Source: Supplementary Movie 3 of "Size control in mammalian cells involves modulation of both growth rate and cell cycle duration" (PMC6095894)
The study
The authors measure the volume of single living mammalian cells over whole cell cycles, in several cell lines and primary human cells, and ask how cell size is controlled.

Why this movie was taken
It shows the combined recording of volume and cell cycle phase, for one untreated HT29 cell (human colorectal cancer line) expressing hgeminin-mCherry, followed over one cell cycle on fibronectin-coated glass in a chamber of known height (20-24 µm). Left: fluorescence exclusion (FXm). The medium contains 10 kDa dextran-Alexa 488, which does not enter the cell, so cells look dark on a bright field; darker means taller, and the signal summed over the cell gives its volume. Right: hgeminin-mCherry, a marker that accumulates in the nucleus from S-phase entry. 10x objective; 10 min per frame (the methods give 30 min for the geminin channel). Clock in h:min; the last frame reads 19:50, though the description gives 18 h 40 min. Scale bar 20 µm.

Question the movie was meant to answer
How do the cell's exclusion image and its geminin signal change over time, and can cell cycle phases be timed from them?

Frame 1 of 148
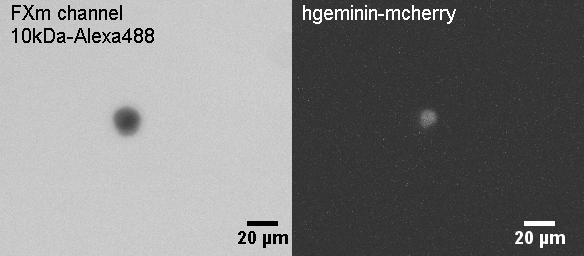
This is a single HT29 colorectal cancer cell, followed so that its growth and its progress through the cell cycle can be read together. Its plasma membrane keeps out the dextran, so the cell displaces fluorescent medium in proportion to its local height, and the summed deficit gives its volume. The geminin reporter reads out proteolysis: in cycling cells, APC/C marks geminin for destruction from anaphase through G1, and the protein builds up in the nucleus once APC/C is switched off around S-phase entry. Loss of signal should therefore mark division, its return the G1/S transition, and the volume at each point can be compared.

The cell is already geminin-positive, so it is past G1 and probably the mother of the cell whose cycle will be followed. It is compact and nearly round, about 17 to 18 µm across and tallest at its centre, with little sign of a thin spread margin. Geminin fills a smaller patch, about 11 µm across, which fits an intact nucleus and so S or G2. Had the nuclear envelope broken down, geminin would be expected to spread through the cell. Rounding alone does not show mitosis, since a weakly spread interphase cell can look like this; one frame cannot settle how close division is.

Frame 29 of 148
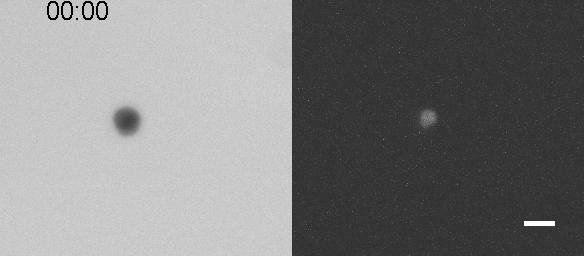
The cell has not changed because no time has passed for it: the clock reads 00:00, and the exclusion image and the geminin patch match the opening view, so the first 28 frames are a held title image. Counting 10 min per frame from here gives 19:50 at frame 148, in agreement with the clock. The unchanged rounding and nuclear geminin therefore cannot be taken as hours of stable volume or an arrest in S or G2, and they add nothing about how close the cell is to division.

This is the true starting state: a compact, geminin-positive cell in which APC/C is presumably not yet degrading the reporter. If it is the mother, as I guessed, division should come early, leaving most of the recording for a daughter's cycle.

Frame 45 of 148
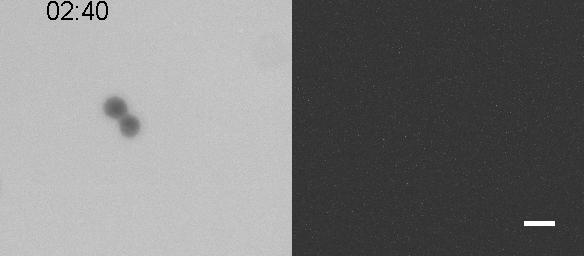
The mother enters mitosis, swells and divides, as guessed. She grows taller and rounder from 00:10 to 00:50, and her excluded volume rises by about 20%. Growth alone would hardly do this in under an hour; it fits mitotic swelling, in which other cells take up water from prophase to metaphase, gain 10-20% and recover in anaphase (PMC9090323). Geminin is still nuclear at 00:30 and fills the whole cell by 00:40, so the nuclear envelope has broken down. The signal becomes fainter per area but its sum does not fall, so this is dilution into the cytoplasm, not destruction.

By 01:10 cytokinesis has produced two daughters, which together keep only about 40% of her geminin; by 01:40 none is detectable. Destruction has therefore begun between 01:00 and 01:10, as expected if APC/C, probably with Cdc20 and then Cdh1, marks geminin for the proteasome from anaphase onward.

The pair's summed volume falls back to near the mother's value before rounding, so the swelling is reversible. Division is slightly unequal: the smaller daughter has about 85-90% of her sister's volume. Both are now in early G1, geminin-negative, still round and touching.

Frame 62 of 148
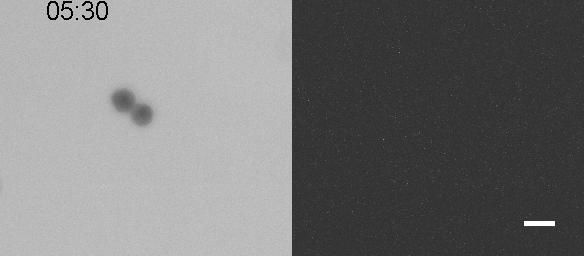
Both daughters remain in G1, now about four hours after cytokinesis: neither nucleus has accumulated detectable geminin by 05:30. APC/C, probably with Cdh1, is presumably still having the reporter destroyed as fast as it is made. Low geminin is therefore active clearance rather than inactivity, and the cells can synthesise other proteins and grow meanwhile.

They have only begun to grow. Measured against the surrounding dextran, which is itself dimming, their volumes stay nearly level until about 04:00 and then rise together, by roughly 6-7% each by 05:30. Both do this while staying compact and dome-like, without a thin spread margin, and the larger-born sister stays the larger.

The sisters stay in contact while the pair turns slightly and shifts by about 9 µm, almost all of it after 03:40. Adhesion, or a persistent midbody bridge, could hold them together; weak substrate attachment probably lets them move as a unit, by slow crawling or passive drift.

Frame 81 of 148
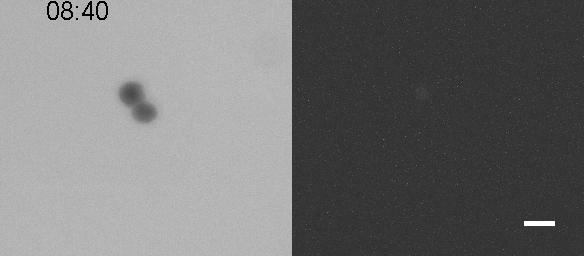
The larger sister is now leaving G1: a faint geminin patch first rises above background over her at 07:10 and strengthens steadily at 07:40, 08:10 and 08:40. APC/C-Cdh1 has probably been switched off, in other cells by cyclin E-CDK2 activity and the inhibitor Emi1 (PMC7576148), so newly made reporter survives in her nucleus. Her G1 therefore lasted about 6 hours from cytokinesis; this is an upper estimate, because the reporter must build up to a detectable level and is sampled every 30 min.

Her sister has no clear geminin yet, so the two are desynchronising despite their shared birth. The leading cell is the larger one, which is consistent with size influencing G1 exit, but one pair cannot show that.

Both cells are growing, the leader faster: her volume rises by close to a fifth over these three hours and her sister's by under a tenth. When geminin first appears, the leader is roughly 15% above her birth volume. The pair turns until 07:10, then partly turns back by 08:10, which favours shifting adhesions or slow crawling over steady drift.

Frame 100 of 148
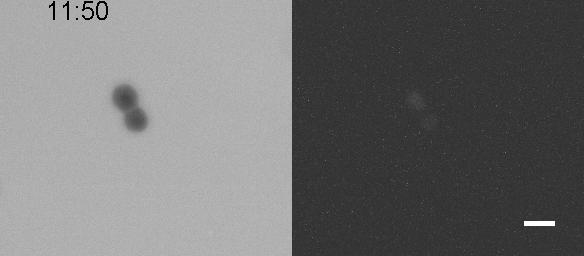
The smaller sister now follows the larger out of G1: her geminin first rises above background at 09:10, is still marginal at 09:40, and forms a recognisable patch from 10:10. APC/C-Cdh1 has probably been shut off in her too, so both daughters are likely in S phase. Her G1 lasted roughly 8 to 9 hours from cytokinesis, about 2 to 2.5 hours longer than her sister's. In that longer G1 she gains a similar amount of volume to the leader, and so a slightly larger fraction, from a smaller start. In HeLa cells, smaller nuclei at birth likewise go with longer G1, though only loosely (PMC6031432). This is one pair, and unequal inheritance of CDK regulators or mitogen signalling could produce the same lag.

The leader's geminin slowly strengthens while staying confined to a nucleus-sized patch, as expected if synthesis now outpaces destruction and the nuclear envelope is intact. She gains about 14% in volume over the interval, and her sister about 20%. The sister, elongated at 08:40, rounds up by 09:10, but her rise in summed exclusion shows real growth and not only reshaping. They remain in contact as the pair swings back and forth.

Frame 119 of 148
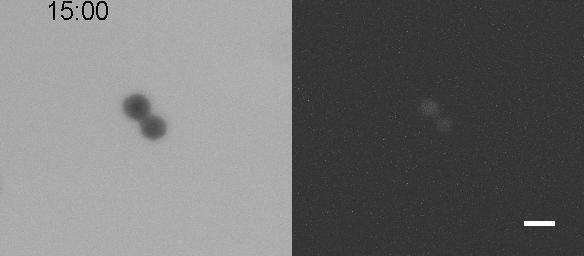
Both sisters are progressing through S or G2, building up geminin because synthesis now outpaces destruction. The leader's signal strengthens, most clearly after 13:20, and her sister's is plainer by 15:00 but only about half as strong, where the leader's stood some four hours earlier. That is more than their 2 to 2.5 hour offset in G1 exit, so the sister is accumulating the reporter more slowly as well as later. She may be progressing more slowly, or simply making less reporter. In both, geminin stays in a nucleus-sized patch, so neither has broken down its nuclear envelope. Geminin is present through S and G2 alike, so it cannot show when replication ends.

Both keep growing at a similar pace, by roughly 10% in volume over these three hours. The leader elongates by 14:30 and is rounder at 15:00, a reshaping that does not interrupt her gain in volume.

The pair travels about 10 µm, mostly after 13:20, still joined and changing orientation back and forth. Weak, shifting adhesions remain the likeliest explanation, though drift may contribute.

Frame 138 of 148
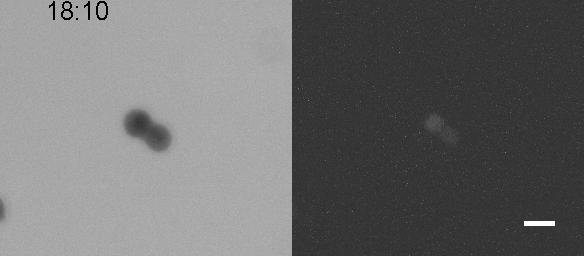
The leader is still in S or G2 and growing fast: she gains nearly a fifth in volume over three hours and becomes clearly taller, while her geminin rises until about 17:00 and then levels off. It remains confined to a nuclear patch inside a cell about 18 µm across, so her nuclear envelope is intact. Because her volume rises steadily without narrowing, this is growth rather than reshaping; without geminin spreading there is no evidence of mitosis. About eleven hours after her geminin appeared, and at over 1.8 times her birth volume, she is probably late in this phase.

The sister stays behind but does not stand still. Her geminin rises by roughly a fifth to a quarter by 16:10 and then holds at about half the leader's level, and she gains about 10% in volume.

The sisters' junction looks broader by 18:10, possibly through cadherin adhesion, which epithelial cells use, though overlapping blurred edges could contribute. They shift about 9 µm, mainly from 15:30 to 16:40, and turn again after 17:40. A second geminin-positive cell entering the field shifts the same way around 16:30, so shared drift may contribute; it later moves on while the pair stays put, so drift is not the whole cause.

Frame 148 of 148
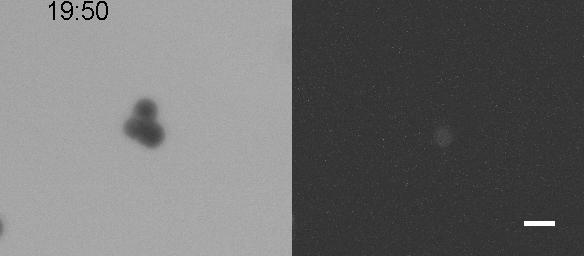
The leader completes her cycle by dividing, while her sister stays in S or G2. From 18:20 to 18:50 she rounds, reaches her tallest and swells by about 20%, as her mother did, probably through cortical tension and osmotic water uptake. Her junction with the sister narrows by 18:40, suggesting that rounding partly loosens their contact. Geminin, nuclear at 18:10, fills her whole cell at 18:40 without a fall in its total, so her nuclear envelope has broken down and the fainter signal is dilution. By 19:10 she has become two daughters without clearly detectable geminin, one with about a quarter less volume than the other; APC/C has presumably had it destroyed again. Their summed volume drops back towards the leader's before rounding. The sister's geminin persists and even rises a little, showing that the loss belongs to the dividing cell alone.

From division to division the leader took 18 hours: about 6 of G1, 11 to 11.5 of S plus G2, then roughly 30 to 60 minutes of mitosis. At her swollen peak she is within 5% of her mother's, so growth over the cycle roughly restored division size. Geminin cannot separate S from G2, and its sampling limits each boundary to about half an hour.

By 19:50 the smaller daughter and the sister form a broad contact or overlap, so the cells are regrouping after mitosis.

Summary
Each HT29 cell excludes dextran in proportion to its volume, while the nuclear geminin reporter follows the balance between synthesis and destruction presumably driven by APC/C. After the title hold, the geminin-positive mother rounded and swelled by about 20% within an hour. Geminin filled her by 00:40, indicating nuclear envelope breakdown, and she had split by 01:10 into two slightly unequal daughters, whose geminin was gone by 01:40.

Both stayed compact and in contact through G1, hardly growing until about 04:00. Geminin rose above background in the larger daughter at 07:10 and in the smaller at 09:10 (recognisable from 10:10), marking probable S-phase entry. The leader kept growing, to over 1.8 times her birth volume, and accumulated geminin until about 17:00. At 18:20-18:50 she rounded and swelled, geminin spread through her, and by 19:10 she had become two daughters without clearly detectable geminin. Her sister was still geminin-positive at 19:50, undivided. The leader's cycle took 18 hours: about 6 of G1, 11-11.5 of S plus G2, and 30-60 minutes of mitosis.

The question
The movie largely answers it. Over the cycle the leader becomes wider and darker, then splits; her geminin spreads and disappears at division, returns after hours and rises towards the next mitosis. Divisions are clear in both channels (frames 33-39 and 140-144). G1 exit is less sharp: the first geminin is faint (frames 72-78 for the leader, 84-90 for her sister) and sampled every 30 min, so G1 lengths are upper estimates. Geminin cannot separate S from G2. Relative volume can be read if exclusion is compared with the dimming dextran around the cells: the leader gains roughly 15% in G1 and most of her volume afterwards, and peaks in mitosis within 5% of her mother. Absolute volume needs the exact chamber height and dark level, and one cell cannot show how size is controlled.

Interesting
The sisters desynchronise: the smaller-born one spends 2-2.5 hours longer in G1 and gains a similar volume there. This could reflect size-dependent G1 exit, for which HeLa nuclei give a loose precedent (PMC6031432), or unequal inheritance of CDK regulators. The lag is fairly certain, its cause is not. Comparing birth volume with G1 length and G1 growth across many sister pairs, alongside p21 or cyclin D reporters, would test it.

Both dividing cells swell by about 20% and their daughters' summed volume falls back. This fits the reversible mitotic water uptake seen in other cells (PMC9090323); with two cases it is fairly certain here, its mechanism untested. Blocking sodium-hydrogen exchange, which prevents it in those cells, would test it. Volume at birth or division should therefore be read outside this window.

The sister's geminin rises slowly and stays near half the leader's level, her lag at equal signal widening to about four hours, and the leader carries less than half the geminin her mother did. Progress may be slow, or the reporter may be bleaching or less expressed; confidence is low. A PCNA reporter and a bleaching control would separate these.

The sisters stay joined for about 17 hours while turning back and forth, and regroup after the leader divides. Cadherin adhesion strong relative to substrate attachment could explain this, though drift or a persistent midbody might contribute. The contact is clear, its basis a guess. Blocking E-cadherin, imaging midbodies and varying fibronectin would test it.

